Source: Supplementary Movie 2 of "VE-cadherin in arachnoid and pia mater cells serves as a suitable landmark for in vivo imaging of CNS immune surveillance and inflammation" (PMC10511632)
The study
The authors use two-photon microscopy in living, anaesthetised reporter mice to image the membranes (meninges) covering the brain and spinal cord, and ask how these layers separate compartments for fluid, tracers and immune cells.

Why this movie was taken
It is part of a check on how surgical preparations for brain imaging (skull thinning or an acute cranial window) affect what is seen. Here the brain of a VE-cadherin-GFP knock-in mouse is filmed through a thinned skull; the paper says imaging was done right after surgery. Green is VE-cadherin-GFP, a cell-junction protein fused to GFP at its own gene locus; the legend assigns it to dural vessels, arachnoid mater and pia mater. Blue is second-harmonic generation, a label-free signal mainly from collagen, showing bone and dura mater. Single panel, apparently a side view through the layers with the skull side up. The clock reads hours:minutes:seconds and ends at about 1 h; frame interval not stated for this movie. Scale bar 50 µm. The movie opens with a title card.

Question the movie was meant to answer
Does the arrangement of the layers at the brain surface stay stable or change during imaging through a thinned skull?

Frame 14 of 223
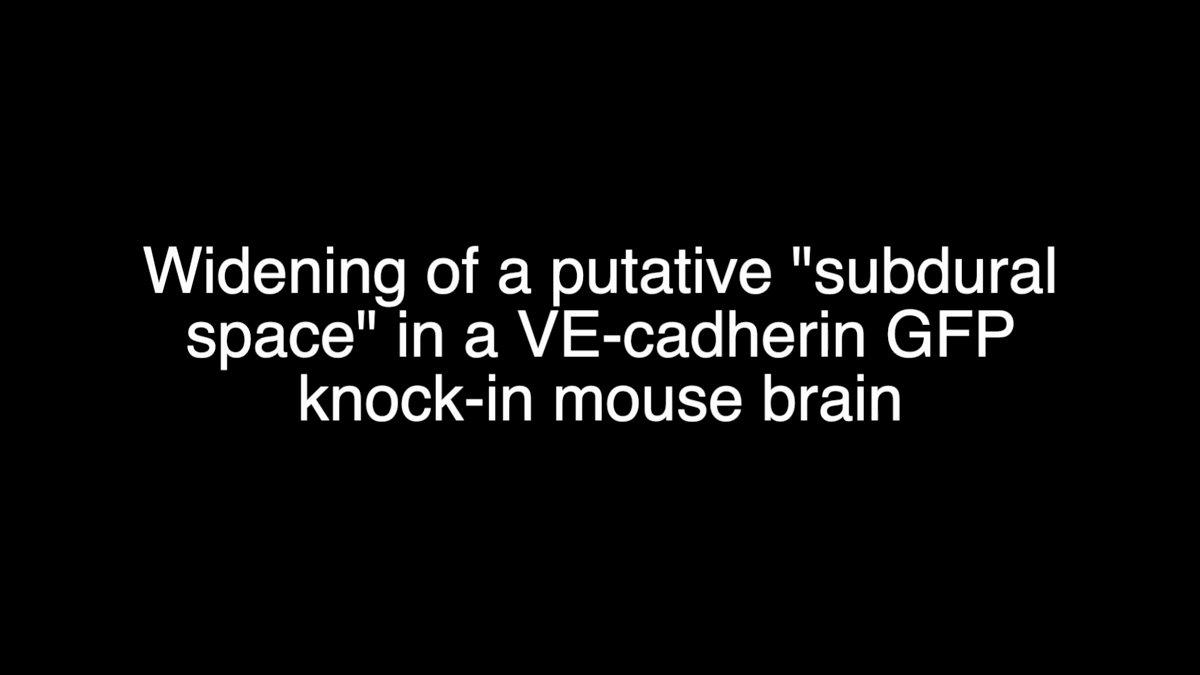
The meninges wrap the brain in layers: dura mater, rich in collagen and blood vessels, lies beneath the skull; the arachnoid, whose barrier cells are sealed by junctions, lies under it; then come the cerebrospinal fluid-filled subarachnoid space and the thin pia on the brain surface. VE-cadherin holds neighbouring cells together at adherens junctions. Here its GFP fusion should mark dural vessels, arachnoid and pia, while collagen's second-harmonic signal marks bone and dura, so the distance between the layers can be followed without injecting a tracer.

From other work, the innermost dural (dural border) cells normally lie directly against the arachnoid barrier, with no open space between them. That interface is thought to be mechanically weak, so a "subdural space" may be a cleft opened by force or injury. Skull thinning could probably provoke this through heat, vibration, or altered pressure and fluid balance, and the movie tests whether the layers hold their positions for about an hour afterwards.

No tissue is visible yet: the frame is a title card announcing "widening of a putative 'subdural space'". That is the authors' reading, and the starting state of the layers remains unknown. Useful evidence will be whether arachnoid separates from dura, and whether pia moves with it.

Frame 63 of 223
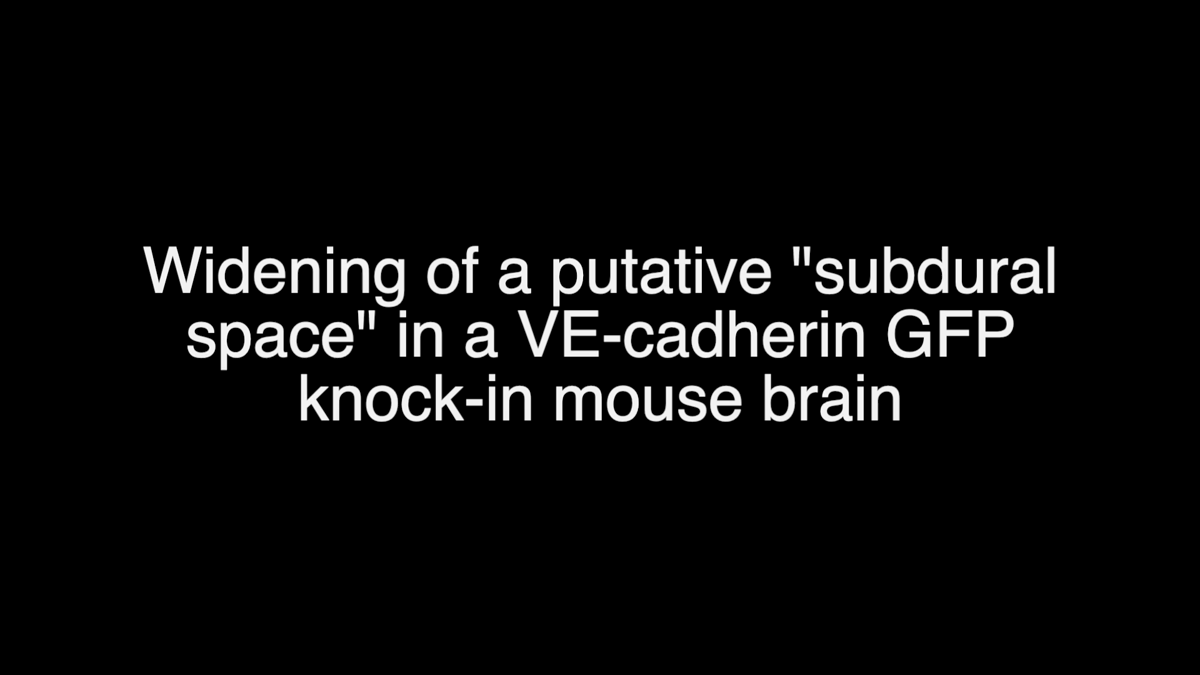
The meninges are still out of sight: the title card remains, so this interval carries no evidence about dura, arachnoid or pia, and no experimental time can be assigned to it.

One point is worth settling before tissue appears. Because the recording began right after surgery, its first tissue frame will show layers that have already been through skull thinning, not an undisturbed baseline. If a gap is already present between the dural collagen and the VE-cadherin-labelled arachnoid, the movie alone cannot say whether it existed before surgery. A gap that grows would be more telling. Growth between dura and arachnoid would suggest that their weak interface is separating, whereas growth between arachnoid and pia would instead point to more fluid in the subarachnoid space, or to the brain surface sinking.

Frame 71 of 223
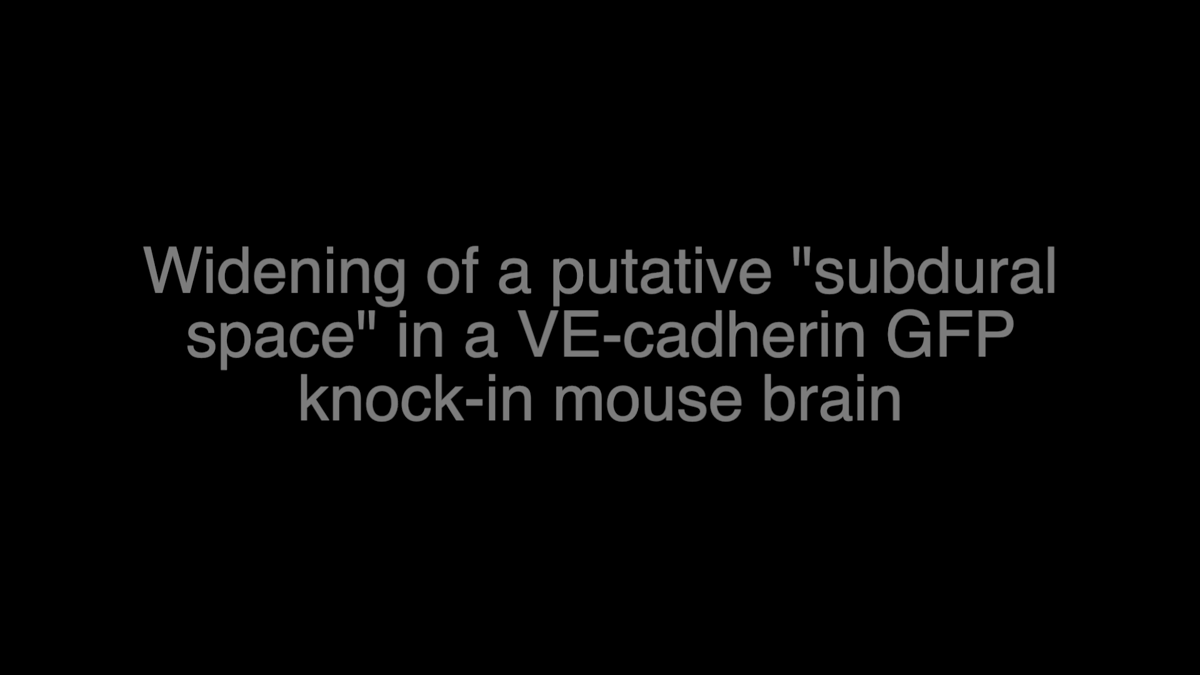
The dura, arachnoid and pia are still not in view: the title card is only fading out, so nothing about the layers can be read from this interval and the question of their stability remains open.

One caution applies to the tissue frames to come. Neither signal fills every cell: VE-cadherin-GFP sits where labelled cells join, and second-harmonic signal comes mainly from fibrillar collagen. The dural border cells, which other work describes as poor in collagen, could therefore look dark even when intact. A dark band between dural collagen and arachnoid would not by itself prove a fluid-filled cleft; it could hold fluid, unlabelled cells, or both. Marked widening within an hour would favour fluid entry or mechanical separation, since cell growth is probably too slow to thicken a layer that quickly.

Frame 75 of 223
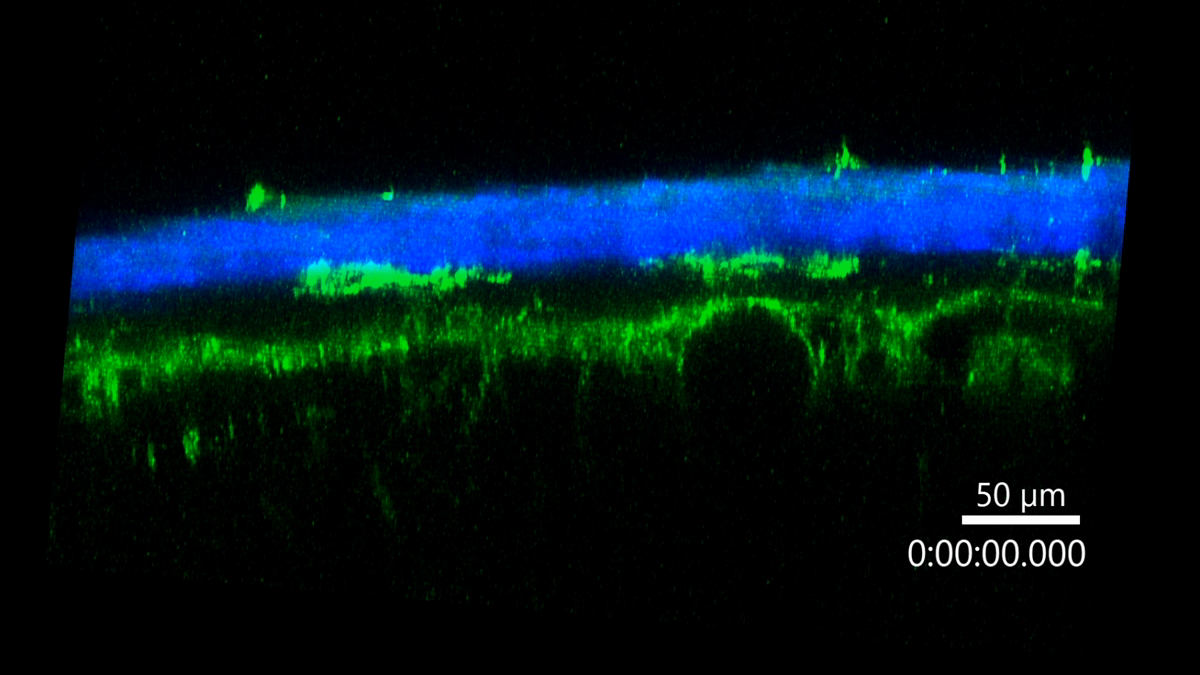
The meninges are now visible at time zero, with dura and the deeper leptomeninges (arachnoid plus pia) already separated by a narrow dark interval. Collagen in thinned bone and dura forms one continuous second-harmonic band, with flat VE-cadherin patches, probably dural vessels, along its inner face. Below, a VE-cadherin layer marks arachnoid and pia, which cannot be told apart over most of its length. It arches over a dark, round profile about 55 µm wide, probably a large surface vessel whose lumen lacks the junctional label. Beyond that vessel the layer does split: a thin sheet, probably arachnoid, spans a dark space about 16 µm deep over a rounded labelled profile, probably a pia-covered vessel. That space is a local gauge of the subarachnoid space.

The interval beneath the dural patches is roughly 10 µm above the large vessel and nearer 20 µm where the surface lies lower. It could be fluid, unlabelled dural border cells or weakly signalling inner dura, and it may predate or follow surgery. This is the starting width; no widening has been shown yet.

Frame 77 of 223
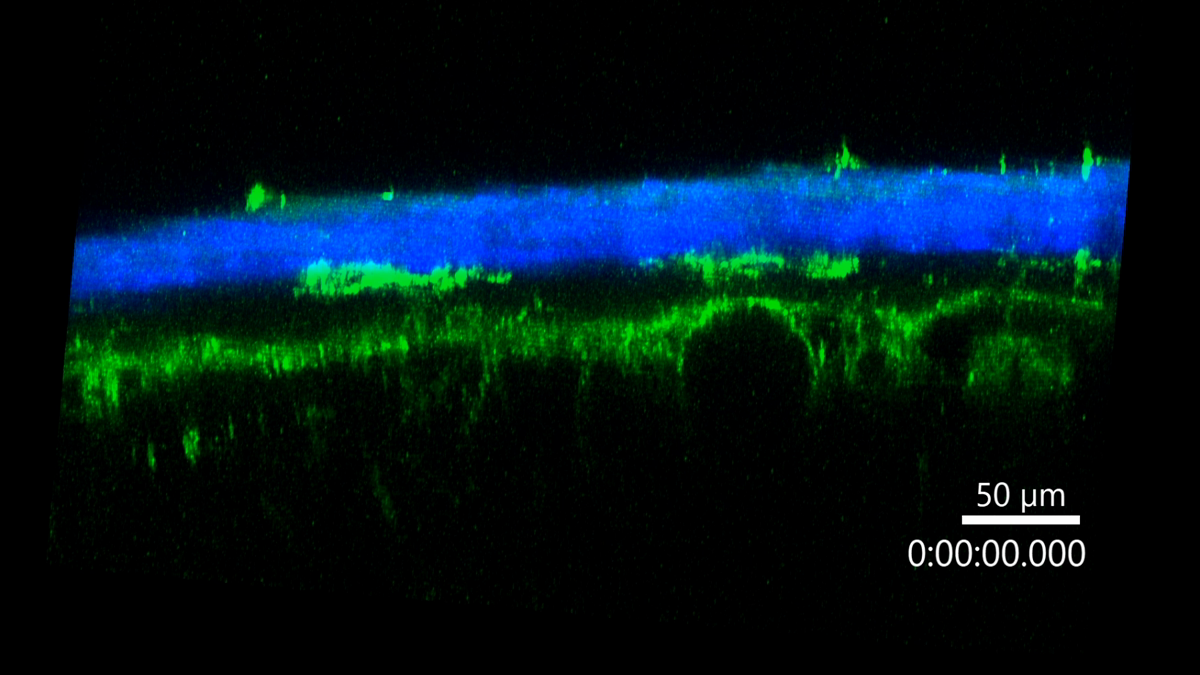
The meninges show no change here, and the clock still reads zero, so this is the same first time point held on screen. The unchanged spacing between dura and leptomeninges is therefore not evidence that the layers are stable.

The large presumed vessel offers a useful control for what follows. Surface vessels can dilate or constrict within seconds to minutes, and because the VE-cadherin layer drapes over this one, a change in its calibre could narrow or widen the interval above it without any separation of the layers. If the vessel is responsible, its profile should change size and the effect should stay local. If the dura-arachnoid interface is opening, or the brain surface is sinking, the interval should also widen away from the vessel, with the vessel's roof moving down along with the neighbouring leptomeninges.

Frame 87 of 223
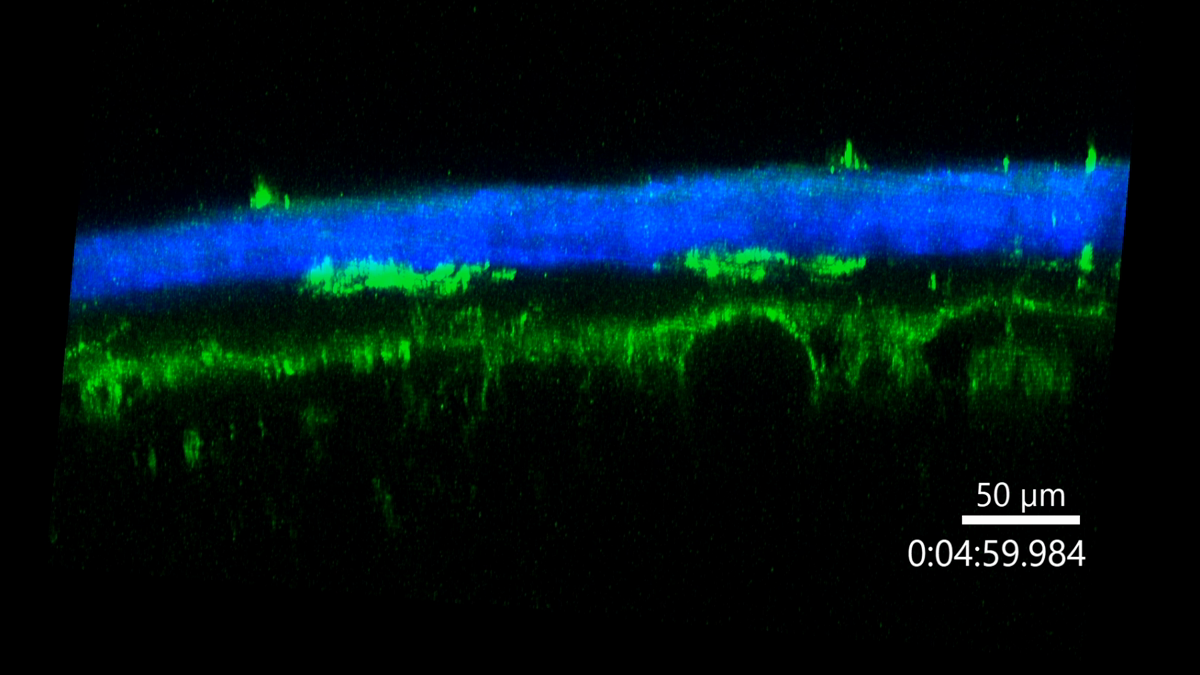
The leptomeninges begin to move away from the dura within the first five minutes. The VE-cadherin layer over the large presumed vessel lies about 4 µm farther from the dural patches, so the interval there grows from roughly 10 µm to about 12-14 µm. The gain is shared about equally between the two 2.5-min steps, so it is a steady start, not a single jump. All layers sink together by about 2.5 µm at 2.5 min, and only the dura returns. The patches stay against the dural collagen, so the dura is not thinning away from the gap. Whole-sample drift would move both layers together, so it cannot explain the difference.

The vessel keeps its width, which argues against constriction, although its floor is invisible and slight flattening cannot be excluded. A slightly smaller separation, about 3 µm, of the neighbouring leptomeninges favours opening of the interface or brain sinking over a purely local effect. Fluid is probably entering beneath the dura, or the brain surface is settling after surgery. Arachnoid and pia remain unresolved here, and a shift this small needs to persist to be convincing.

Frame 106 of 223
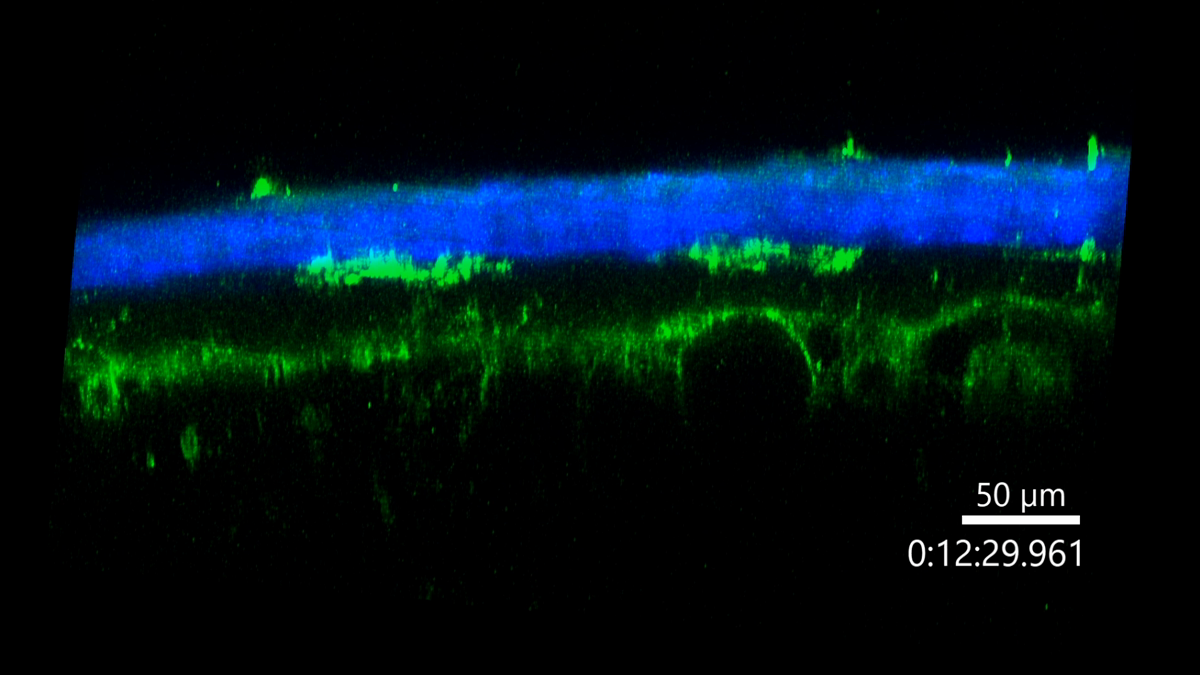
The leptomeninges continue to part from the dura, so the early shift has persisted and grown over 12.5 min. Above the large presumed vessel, the interval widens from about 12-13 to about 16-17 µm. The leptomeninges away from the vessel also lie roughly 3 µm farther from the dural patches, in small steps rather than one jump. Because the vessel keeps its round, roughly 55 µm profile, constriction is now an unlikely cause, and separation across the dura-arachnoid interface or settling of the brain surface fits better.

In this interval bone, dura and dural patches rise together by about 3 µm while the leptomeninges stay almost level. Either the thinned skull and dura are lifting, or the brain is sinking while the whole sample drifts upward; only the relative separation is certain. Some VE-cadherin spots just above the main layer stay with it, but an isolated spot in the gap beyond the vessel rises about 3 µm with the dura. Some labelled tissue within the interval therefore still follows the dural side. The rest of the widening interval is probably fluid, but it is not labelled.

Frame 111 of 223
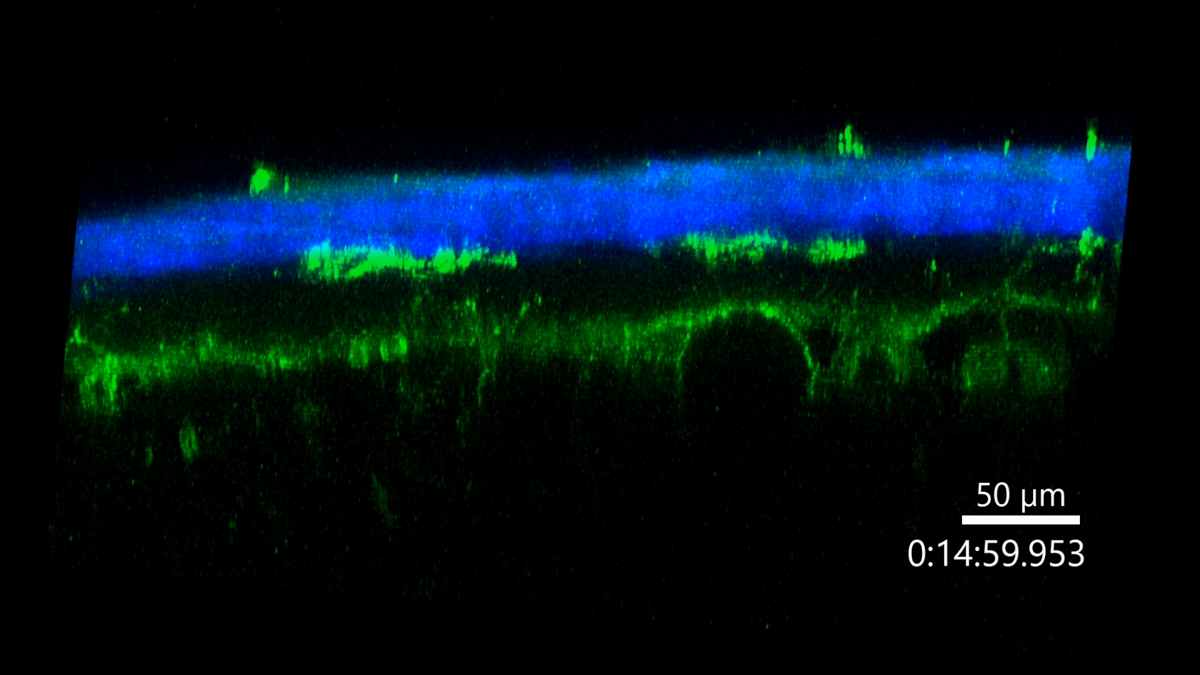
The leptomeninges keep falling behind the rising dura, so the interval above the large presumed vessel grows by another 2-3 µm in 2.5 min, to about 19-20 µm. Dural collagen and patches rise by roughly 4 µm and the vessel roof by only about 2 µm, with a similar mismatch away from the vessel. That vessel keeps its width, so shared upward drift plus separation fits better than a change in vessel calibre.

The isolated VE-cadherin spot within the dark interval again rises with the dura. The parting plane probably lies below this spot, leaving some inner tissue attached to the dura, as would fit a split at or within the dural border cells.

Beyond the vessel, the space between the presumed arachnoid sheet and the profile beneath it keeps its depth, so swelling beneath the arachnoid is not the obvious cause. Fine VE-cadherin strands look sharper. One rises obliquely from that sheet almost to the dural label, and another hangs from the dura partway into the gap; whether they are stretched attachments or small vessels is uncertain.

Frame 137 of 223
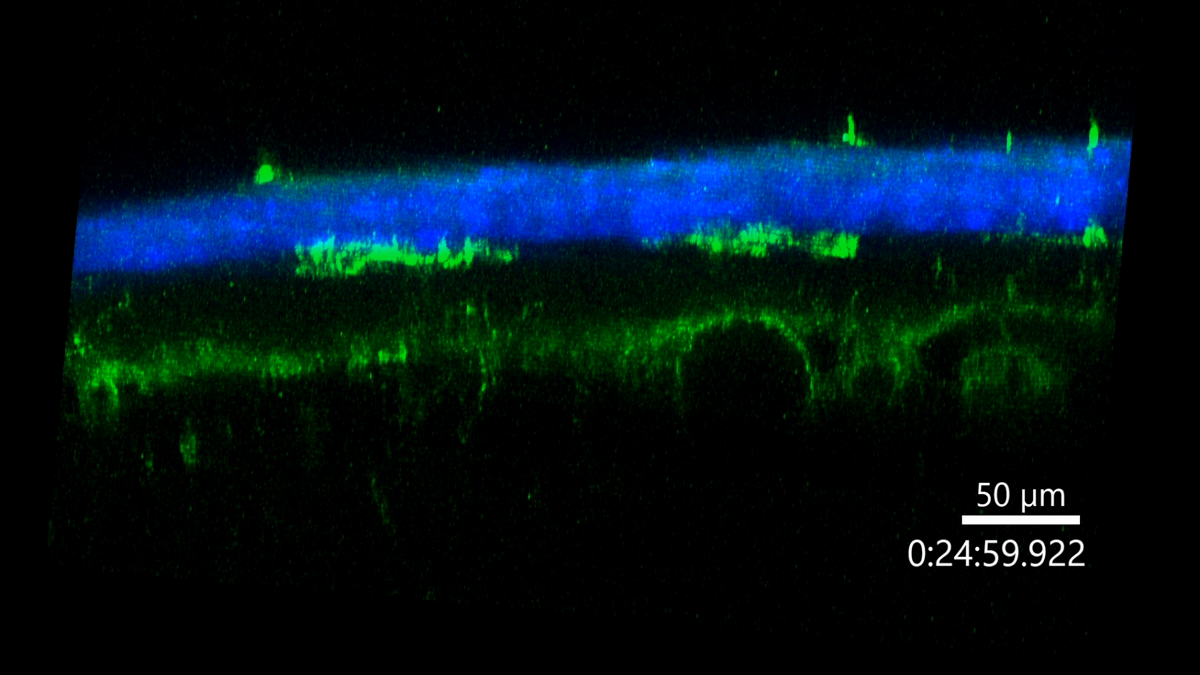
The leptomeninges keep separating from the dura. Above the large presumed vessel the interval grows by about 5 µm in 10 min, to roughly 24-25 µm, in uneven steps of 0.5-2 µm with no sign of slowing by 25 min. The vessel roof now drops by about 3 µm while dural collagen and patches rise by about 2 µm. These opposite movements cannot come from shared drift alone.

A deeper VE-cadherin profile, probably a cortical vessel, also descends by about 3 µm, and the large vessel keeps its width. The brain surface and its covering are therefore probably settling together. The space beneath the presumed arachnoid sheet does not deepen and may narrow by 1-2 µm, which fits opening above the arachnoid, probably with unlabelled fluid filling the gap.

The isolated spot stays nearly level here, between the rising dura and the sinking leptomeninges. It may be loosely tethered within the gap, so it marks the parting plane only weakly. Several fine strands have faded, but detachment cannot be told from movement out of view.

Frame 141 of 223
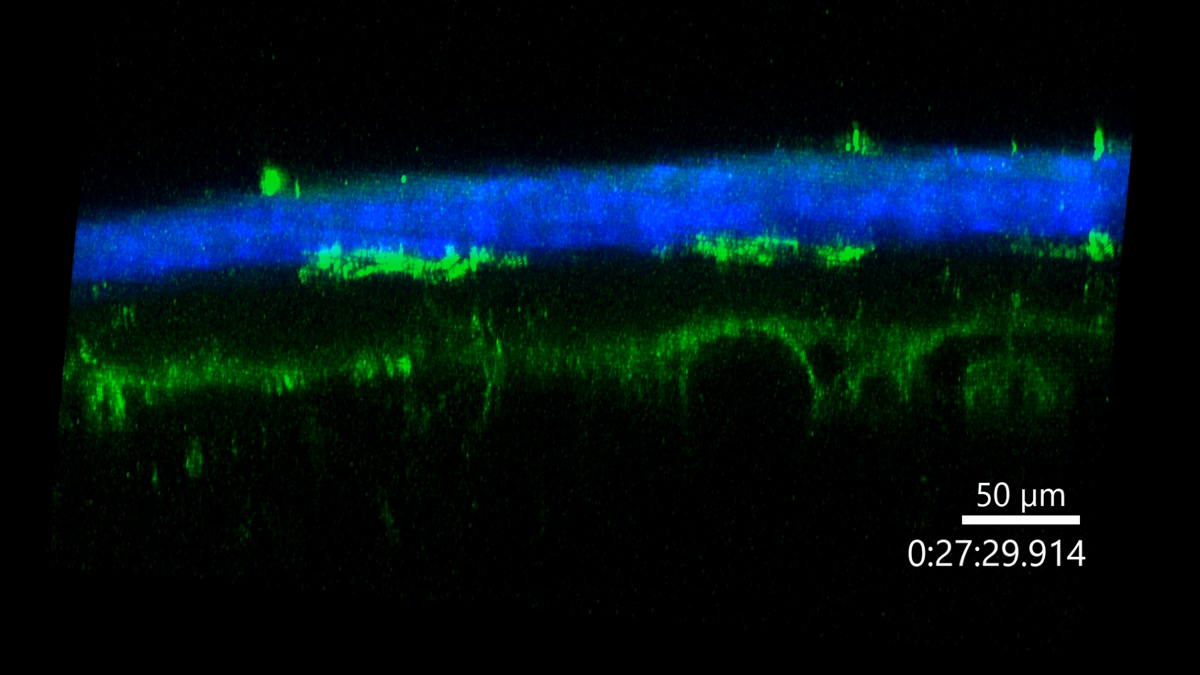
The leptomeninges keep separating from the dura while the whole preparation moves. Over 2.5 min, bone, dura and dural patches descend together by about 3 µm, and the leptomeninges by roughly 4-5 µm. That adds about 1 µm above the large presumed vessel and nearer 2 µm away from it. A single step this small is close to measurement error, but it matches the average pace of the previous ten minutes, so the separation has not clearly halted. All layers also shift sideways in the same direction by about 2 µm, so shared movement of the animal or preparation dominates this step. The dura's reversal from rising to sinking, without the gap closing, argues against continued lifting of the skull as the only cause of separation.

The vessel keeps its width, and the isolated VE-cadherin spot descends with everything around it, so here it does not help locate the parting plane. One fine strand crossing the leptomeninges now resolves as two thin, roughly parallel lines, probably the walls of a small vessel dipping toward the cortex. That makes a stretched attachment less likely for this strand, and suggests that the earlier fading was partly tissue moving out of view.

